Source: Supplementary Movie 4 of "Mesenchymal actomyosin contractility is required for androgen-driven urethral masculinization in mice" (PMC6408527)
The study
The authors culture slices (150 µm thick) of embryonic mouse external genitalia and test what androgen signalling and actomyosin contractility do as the urethra takes shape. Blebbistatin, a nonmuscle myosin II inhibitor, is one of their tools.

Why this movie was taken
It is one of a pair (Movies 4 and 5) in which individual mesenchymal cells were tracked in live-imaged E15.5 male slices, one control and one blebbistatin-treated. The file does not say which is which; by text order this is probably the control. The slice cultures in this comparison receive the androgen DHT (10^-8 M). Single panel, greyscale, apparently transmitted light, from a CV1000 confocal system, with straight tile borders visible. Cell movements were analysed in Imaris; black dots presumably mark tracked cells and magenta lines their recent paths. No structure is labelled. Scale bar 50 µm. No clock is printed; frame interval and total duration are not given.

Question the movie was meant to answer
How do individual mesenchymal cells in the slice move over time, and do their movements have any preferred direction?

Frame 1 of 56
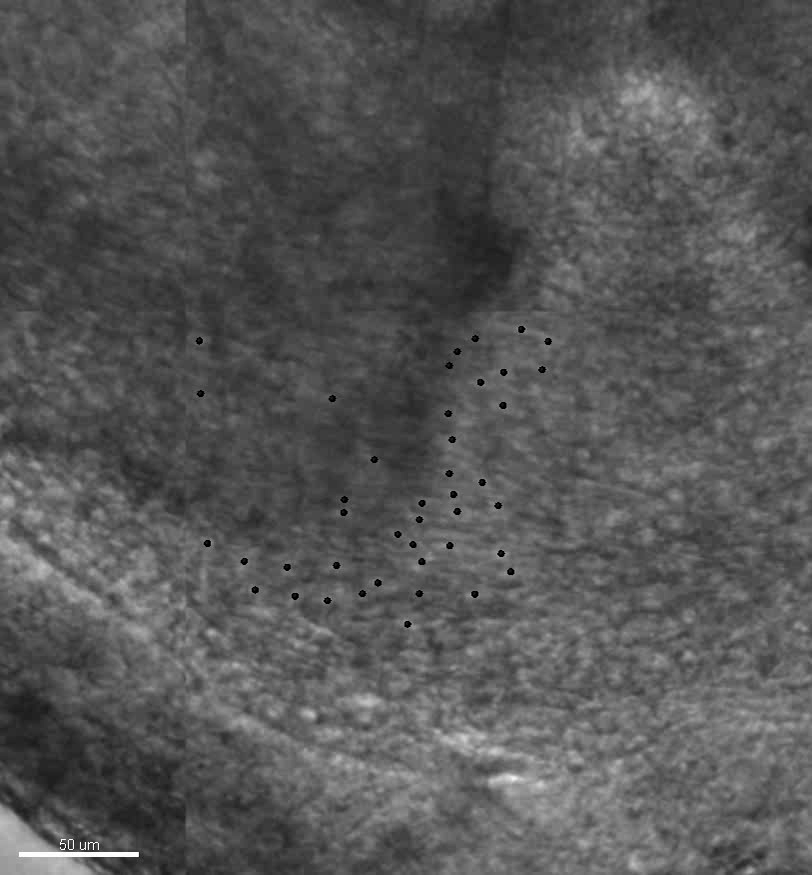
This slice holds the mesenchyme of an embryonic male genital tubercle, the loose connective tissue that surrounds the urethral epithelium and lies beneath the surface epithelium. Around E15.5, other work shows androgen acting largely through receptors in this mesenchyme: cells on both sides of the ventral midline rearrange and gather there, helping to separate the urethra from the surface skin and enclose it as a tube. Nonmuscle myosin II, pulling on actin, can supply force for crawling and for tension passed between neighbours. With DHT present, the experiment asks whether individual cells wander, travel together in a preferred direction, or depend on myosin to do so; this slice is probably the uninhibited control.

At the start, the tissue is continuous and densely cellular. The layered band near its free edge is probably surface epithelium with the mesenchyme beneath it. The darker, tapering region deeper inside may be urethral epithelium, though without a label it could simply be thicker tissue. Roughly forty marked cells form a bent band along and below that region's margin, so the tracking samples one local population. None has a path yet, so speed and direction are still unknown. Later, shared displacement of the whole slice must be distinguished from active migration.

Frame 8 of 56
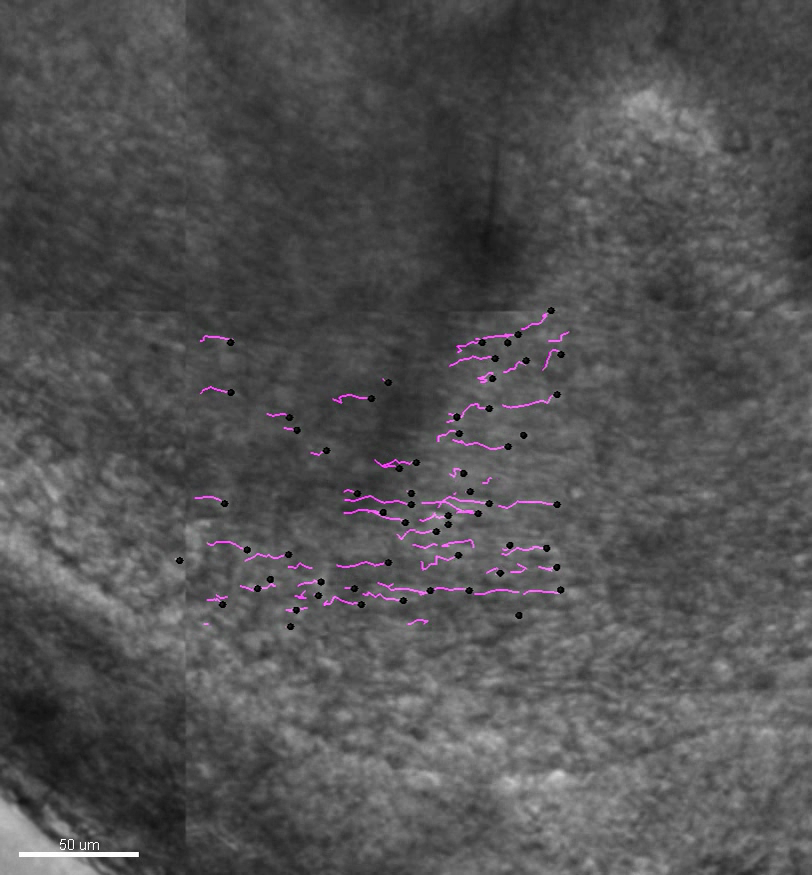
The mesenchyme is flowing inward as a deforming sheet, and the marked cells travel with it on a shared heading instead of wandering. They advance about 2 µm per frame, typically 16 µm over these seven frames, on nearly parallel paths running obliquely away from the surface. Unmarked tissue around them slides the same way at about nine-tenths of that speed, and tissue beside the layered surface band also slides, mostly along the band. Most of the displacement is therefore shared tissue movement; the remainder, about 0.6 µm per frame, could be cells crawling past neighbours or tracking error.

The slice is not simply drifting as a rigid piece. The free edge shifts inward only 2–3 µm, while far ahead of the marked cells the advance falls almost to zero and the tissue moves alongside the dark region instead. Cells in the upper part of the group veer the same way as their surroundings. The mesenchyme is thus shortening along its heading, as a contracting or obstructed tissue might; actomyosin could supply the force, but neither is visible here.

The upper dark region, with a thin dark line through it that may be an epithelial seam or fold, holds its place sideways. Some marked cells lie within the darker tissue, so it is not all urethral epithelium. Sampling appears confined to a fixed window, so the group's edges are not tissue boundaries.

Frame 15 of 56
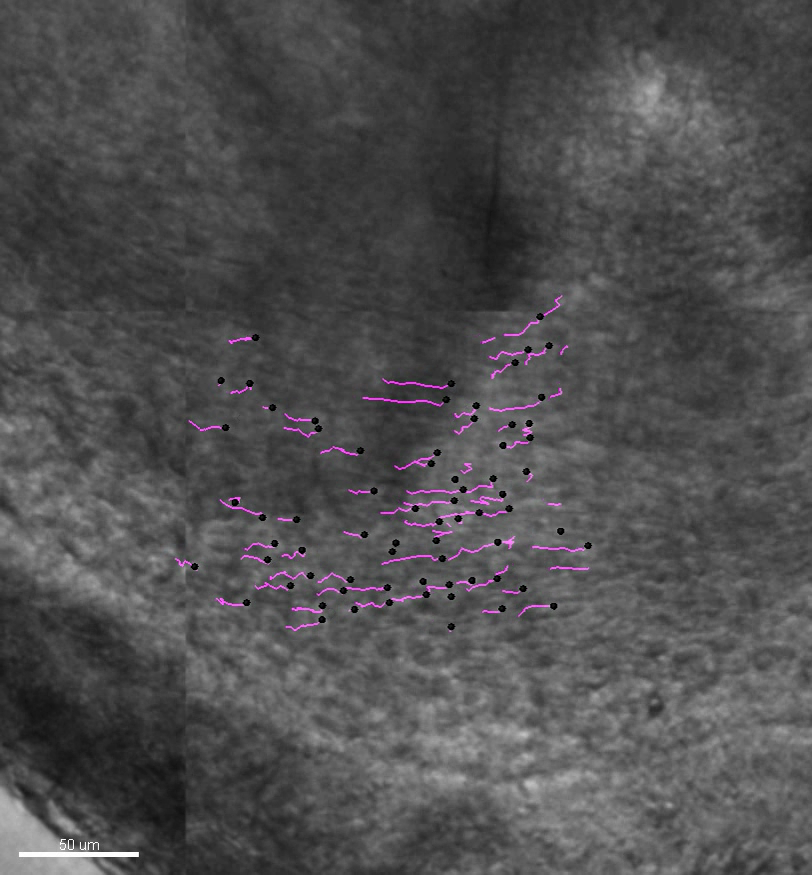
The mesenchyme keeps flowing inward and the marked cells keep their shared heading, so the bias persists through a second interval. Typical displacement falls to about 12 µm in seven frames, and the mean heading begins to tilt along the dark region. Unmarked tissue at the same places moves in nearly the same direction at about three-quarters of the cells' speed, so shared flow still carries most of the motion. The flow again dies away ahead of the group, so the tissue is continuing to shorten along its heading.

Two cells crossing the dark region's lower taper stand apart: they cover about 26–31 µm on nearly straight paths, at least three times as far as the tissue around them. They may be crawling quickly, perhaps along aligned matrix, although mistaken linking between similar cells could also make such paths. As a group the inner cells do not lead; cells nearer the surface are only slightly slower, and a few neighbours make tight loops.

Marked cells on both sides of the dark region travel the same way, so they are not converging on it from opposite sides. Several leading tracks end while their paths linger, which probably reflects lost tracking rather than cell death. Persistence alone cannot show that myosin is uninhibited.

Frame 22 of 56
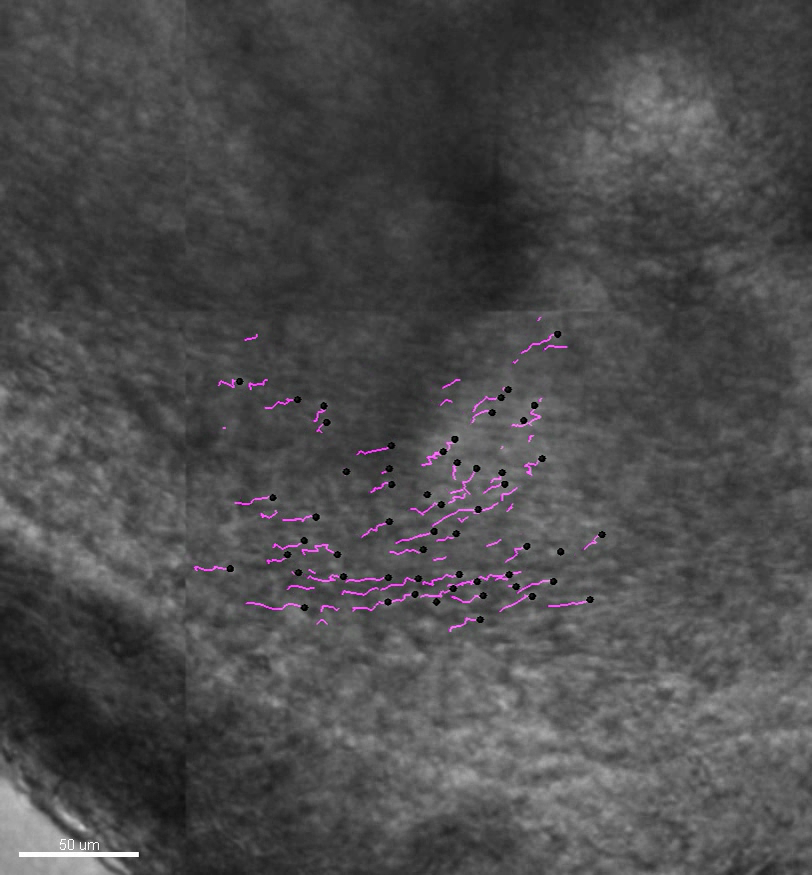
The mesenchymal stream is now bending. Marked cells nearer the surface keep almost the original heading, up to about 17 µm in seven frames, while cells below the dark region's tip and on its far flank turn obliquely along its margin on shorter, kinked paths. The unmarked tissue bends in the same places: it still runs straight near the surface but is diverted alongside the dark region where the far-flank cells slow. The turn is therefore mainly a property of the flowing tissue, and need not mean that each cell senses a new cue. Resistance ahead, from stiffer or denser tissue, or uneven contraction could divert the stream; the movie cannot separate these.

The free edge moves inward by about another 4 µm, roughly 10 µm since the start, so the outer tissue is being drawn in as well, more slowly than the tissue inside. Neighbouring cells still differ by about half a micrometre per frame from the flow around them, which leaves room for some independent crawling. The inner tissue's appearance has changed, probably partly through focus. Marked cells still do not converge from both sides.

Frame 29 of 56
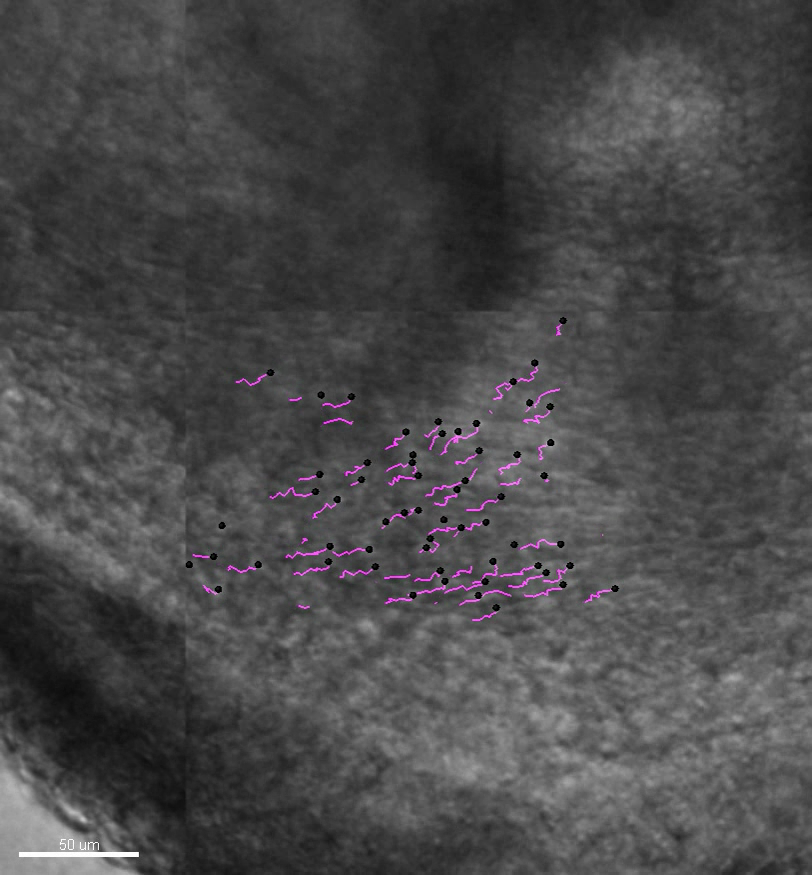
The turn now spreads through the whole stream: nearly all marked cells, including those in the lower row, angle toward the inner tissue, so what looked like two behaviours is a gradual change across one population. The mean heading has swung about 30° from its direction at the start. The unmarked tissue swings by a similar amount, so the mesenchyme is redirecting as a body. A change in tension or in resistance ahead could do this; individual guidance is not needed to explain it.

Speed has not fallen. Cells still cover about 11 µm in seven frames, the longest about 22 µm, and the surrounding tissue moves at about three-quarters of their mean rate. Shorter, kinked paths on the far flank fit the place where the tissue's own advance is weakest. The free edge moves inward by about 4 µm, its pace little changed.

Marked cells on the far flank still do not return toward the dark region. In parts of the unmarked tissue beyond them, slight movement back toward the group may have appeared since frame 15, but the texture there is hard to follow, so opposing flow remains only a possibility. The sustained direction fits working actomyosin but does not prove it.

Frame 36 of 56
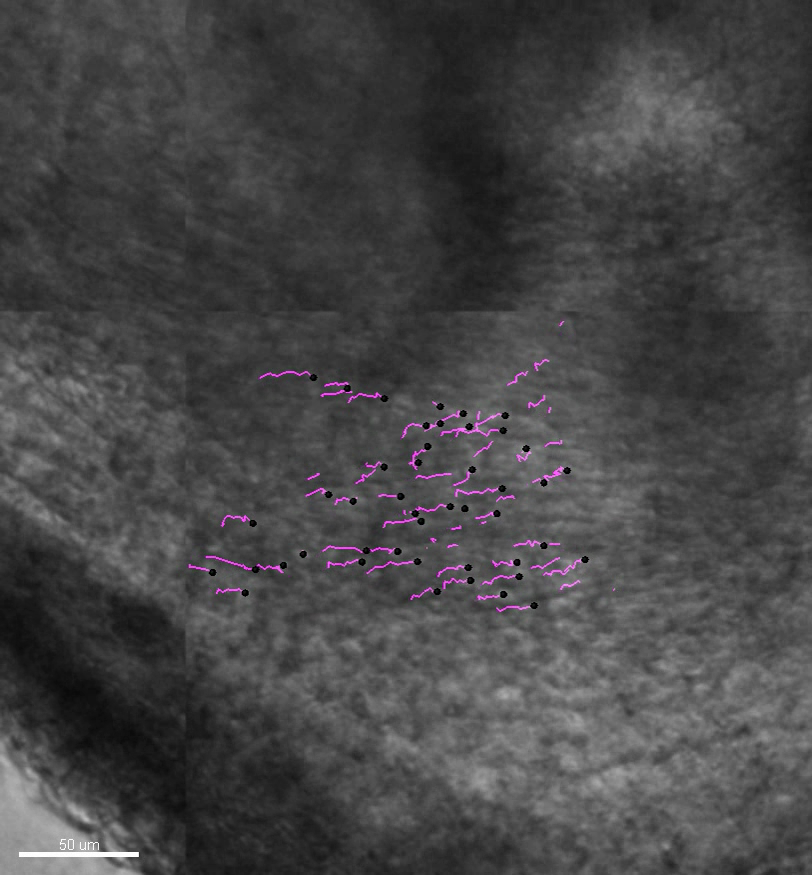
The mesenchymal stream partly straightens: the mean heading relaxes to within about 10° of its original direction, most clearly in the middle of the group and below the dark region's tip. The surrounding tissue straightens with the cells, which makes a shift in tissue-wide tension or resistance a better explanation than separate decisions by each cell. A fixed matrix track explains this poorly, because headings bent and then recovered while the fine tissue grain kept much the same direction.

Overall speed is steady at about 11 µm in seven frames, but it is uneven. A few cells on the near side of the dark region go farthest, up to about 19 µm, and clearly outpace local tissue, so they are the best candidates here for active crawling. Cells nearer the surface also run fast and straight, in tissue that itself moves fast there; inner cells cover less and kink more, where the tissue is slower. Crowding is possible but not needed to explain that difference.

The free edge moves inward by a further 2–3 µm. Many far-flank tracks have ended, so behaviour there is less well sampled. Marked cells still do not converge from both sides.

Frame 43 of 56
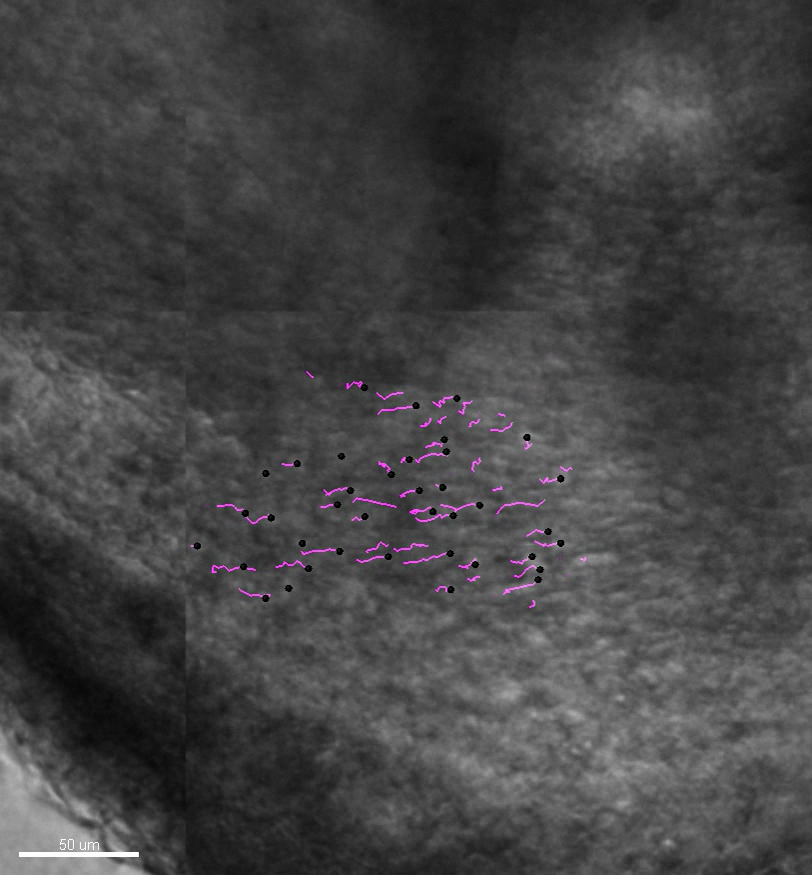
The mesenchymal stream slows. Marked cells cover about 8 µm in seven frames, down from 11, the longest about 14 µm, and their paths are the most irregular so far. The unmarked tissue slows by a similar fraction, so the loss of pace belongs largely to the tissue as a whole: its driving force may be weakening, or resistance ahead may be growing. Photodamage or declining slice health could do the same, and the movie cannot exclude them.

Cells in the middle and lower rows still hold nearly the original axis, while those below the dark region's tip and toward its far flank make short, hooked or partly reversed paths. Tissue there also advances least. Cells leaving focus could shorten some paths, and several tracks end.

The inner tissue has a fine grain roughly parallel to the straight tracks, but the grain was already present at the start and has changed direction less than the headings have. It could be aligned matrix or elongated cells, and contact guidance may help set the general axis, but it cannot account for the turns. The free edge still moves inward by 3–4 µm. Newly marked cells lie mostly nearer the surface, so the group's unchanged inner limit does not show that movement has stopped.

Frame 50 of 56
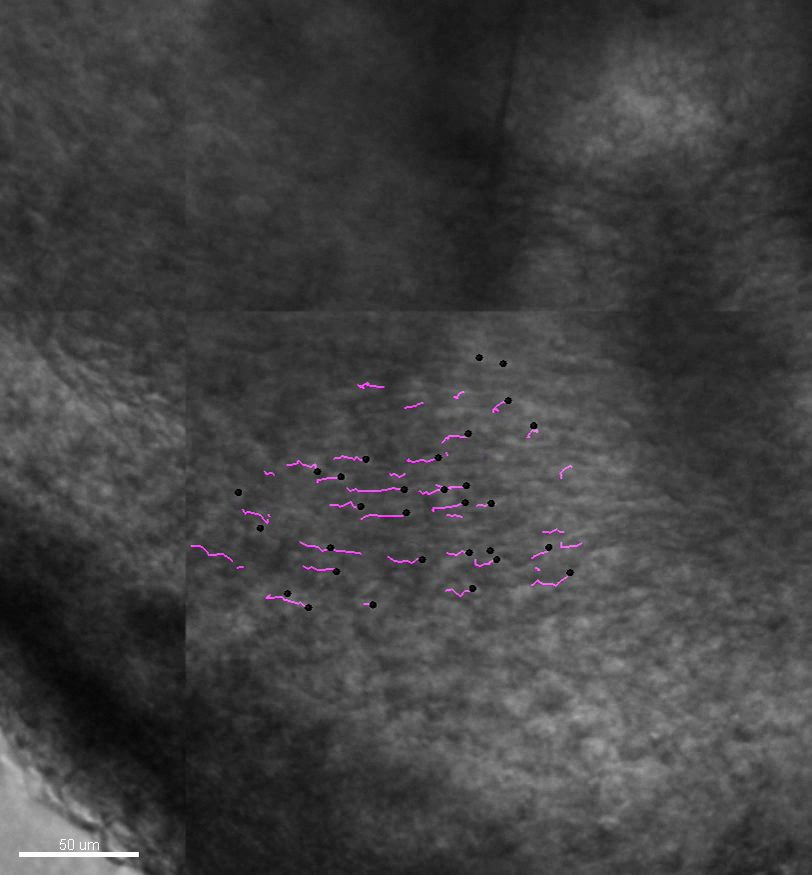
The mesenchymal stream recovers some pace, to about 10 µm in seven frames, and returns close to its original heading. Its middle holds the straightest course, with two neighbouring paths of about 19 and 23 µm, each spanning eight or nine frames. Headings fan with position: several cells nearer the surface angle slightly away from the dark region, while inner cells near its tip and far flank turn obliquely along it and move less. Unmarked tissue shows the same fan, so a curved tissue flow explains the pattern without separate guidance of each cell. It accounts for about two-thirds of the cells' advance; the rest may be crawling, or tissue motion that is underestimated.

The free edge has stopped advancing although the tissue inside still flows, so continued inward movement of the margin is not needed for the interior to move. The grain still parallels the straight paths, and tension within the flow could align it as well as the reverse.

The thin dark line in the upper dark region, visible earlier, is distinct again. It has stayed within several micrometres of the same lateral position while mesenchyme streams below it, as an anchored epithelial seam or fold might, though its identity is unconfirmed and its clarity varies with focus. Fewer cells are marked, so the thinner band reflects sampling rather than dispersal. Marked cells still do not converge from both sides.

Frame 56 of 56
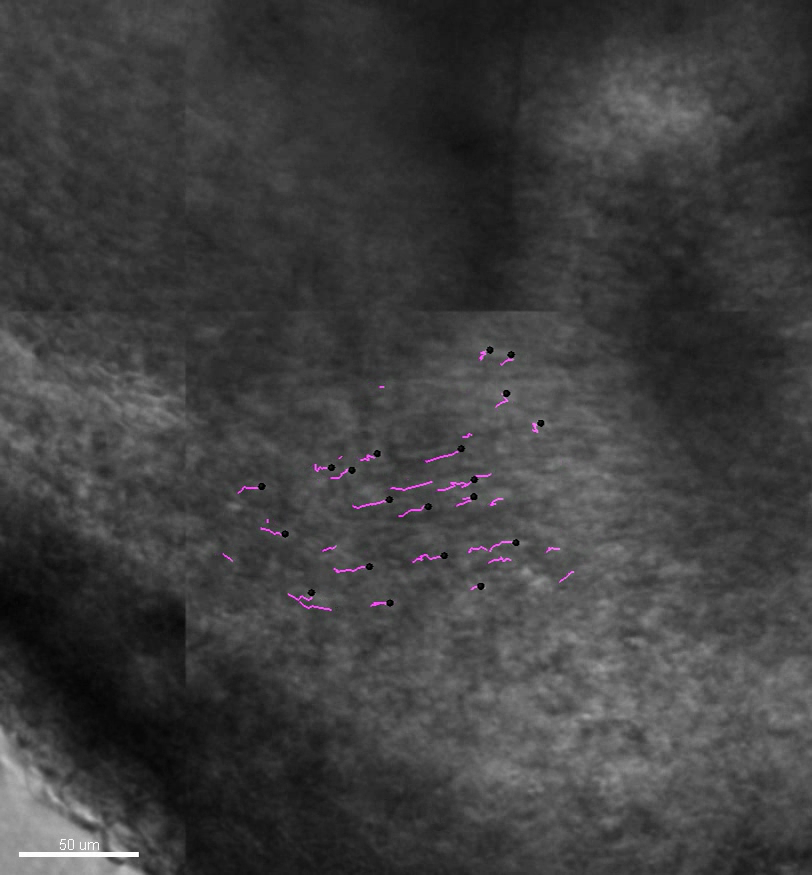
The mesenchyme is still flowing inward at the end, and cells in the middle of the group now tilt together toward the dark region's tip. They cover about 10 µm in six frames on similar paths, and the unmarked tissue tilts too, so this is probably another shift of the tissue flow under changing tension or resistance. The grain shows no equally clear rotation. Cells close to the tip advance only about 3–6 µm, often on hooked paths, while some near the surface still angle slightly the other way, so the fan persists.

The tissue now moves at only about half the marked cells' mean rate, the smallest share in the movie. Cells may be advancing through slower surroundings, or the difference may come from the few cells still marked and fading image detail. The free edge stays still. The thin dark line is fainter but remains in place, which favours a lasting structure seen with varying focus.

Overall, the marked cells show a lasting inward bias, but most of it is shared with a curved, deforming tissue flow that slows ahead of them; a smaller part could be their own crawling. They do not converge from both sides. This fits working actomyosin in the tissue, but only comparison with the paired movie could test its role.

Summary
In the embryonic genital tubercle, other work shows mesenchymal cells responding to androgen and rearranging around the urethral epithelium, with actomyosin-dependent force implicated (PMC9280649). No clock is given, so times are frame numbers. From the first frames the marked cells share a heading inward from the surface, oblique to it, at about 2 µm per frame early and 1.3–1.6 later. Unmarked tissue around them flows the same way at about nine-tenths of their mean speed at first, two-thirds to three-quarters through most of the movie and about half at the end. The flow is not rigid: the free edge advances more slowly, and far ahead of the marked cells the tissue stops advancing and moves alongside the dark region instead. The heading swings about 30° by frame 29, recovers by 36, and tilts again at 43 and 56, with the tissue turning alongside the cells. The stream slows at frames 36–43 and partly recovers.

The free edge moves inward by about 20 µm, some 14 µm of it by frame 29, and stops after about frame 43.

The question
Partly answered. Individual cells have a strong, lasting directional bias and differ in speed; some loop, and a few outpace the tissue around them. Most of the bias is shared with tissue flow, so the tracks do not by themselves show directed crawling; cell motion relative to the tissue is much smaller, about half a micrometre per frame, part of which may be measurement error. Marked cells do not converge from both sides. Unmarked tissue at the far side may move slightly back toward them, but this is uncertain.

In the paired movie, marked cells move only about 0.2–0.4 µm per frame with little persistence, and its tissue is nearly still by the same comparison. If that slice is the blebbistatin-treated one, as text order suggests, the contrast fits myosin driving tissue flow as well as cell movement. The files do not state treatment, and one slice of each cannot exclude differences in position or attachment.

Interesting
1. The tissue ahead of the marked cells shortens along the heading: in the first 14 frames, inward displacement falls from about 20–25 µm to near zero across roughly 80 µm. Contraction, or flow piling up against resistance, could do this; confidence is good for the gradient, low for the cause. Tracking fixed beads or labelled matrix beside nuclei in three dimensions would separate tissue deformation from crawling and movement out of plane.

2. Cells and surrounding tissue change heading together, away from the original axis by frame 29, back by 36, and again later. A changing tension field could steer the whole stream; confidence is moderate for the shared turns, low for the cause. Laser cuts along and across the heading, or local myosin inhibition, would test it.

3. A fine grain roughly parallel to the straight paths is present from the start and rotates less than the headings, so it may bias the axis but does not explain the turns. Mesenchyme sampled inside the nearly still partner slice shows little such grain, so grain and flow may be linked; confidence is low with one slice each. Imaging collagen or fibronectin with labelled nuclei, then perturbing the matrix, would test which comes first.

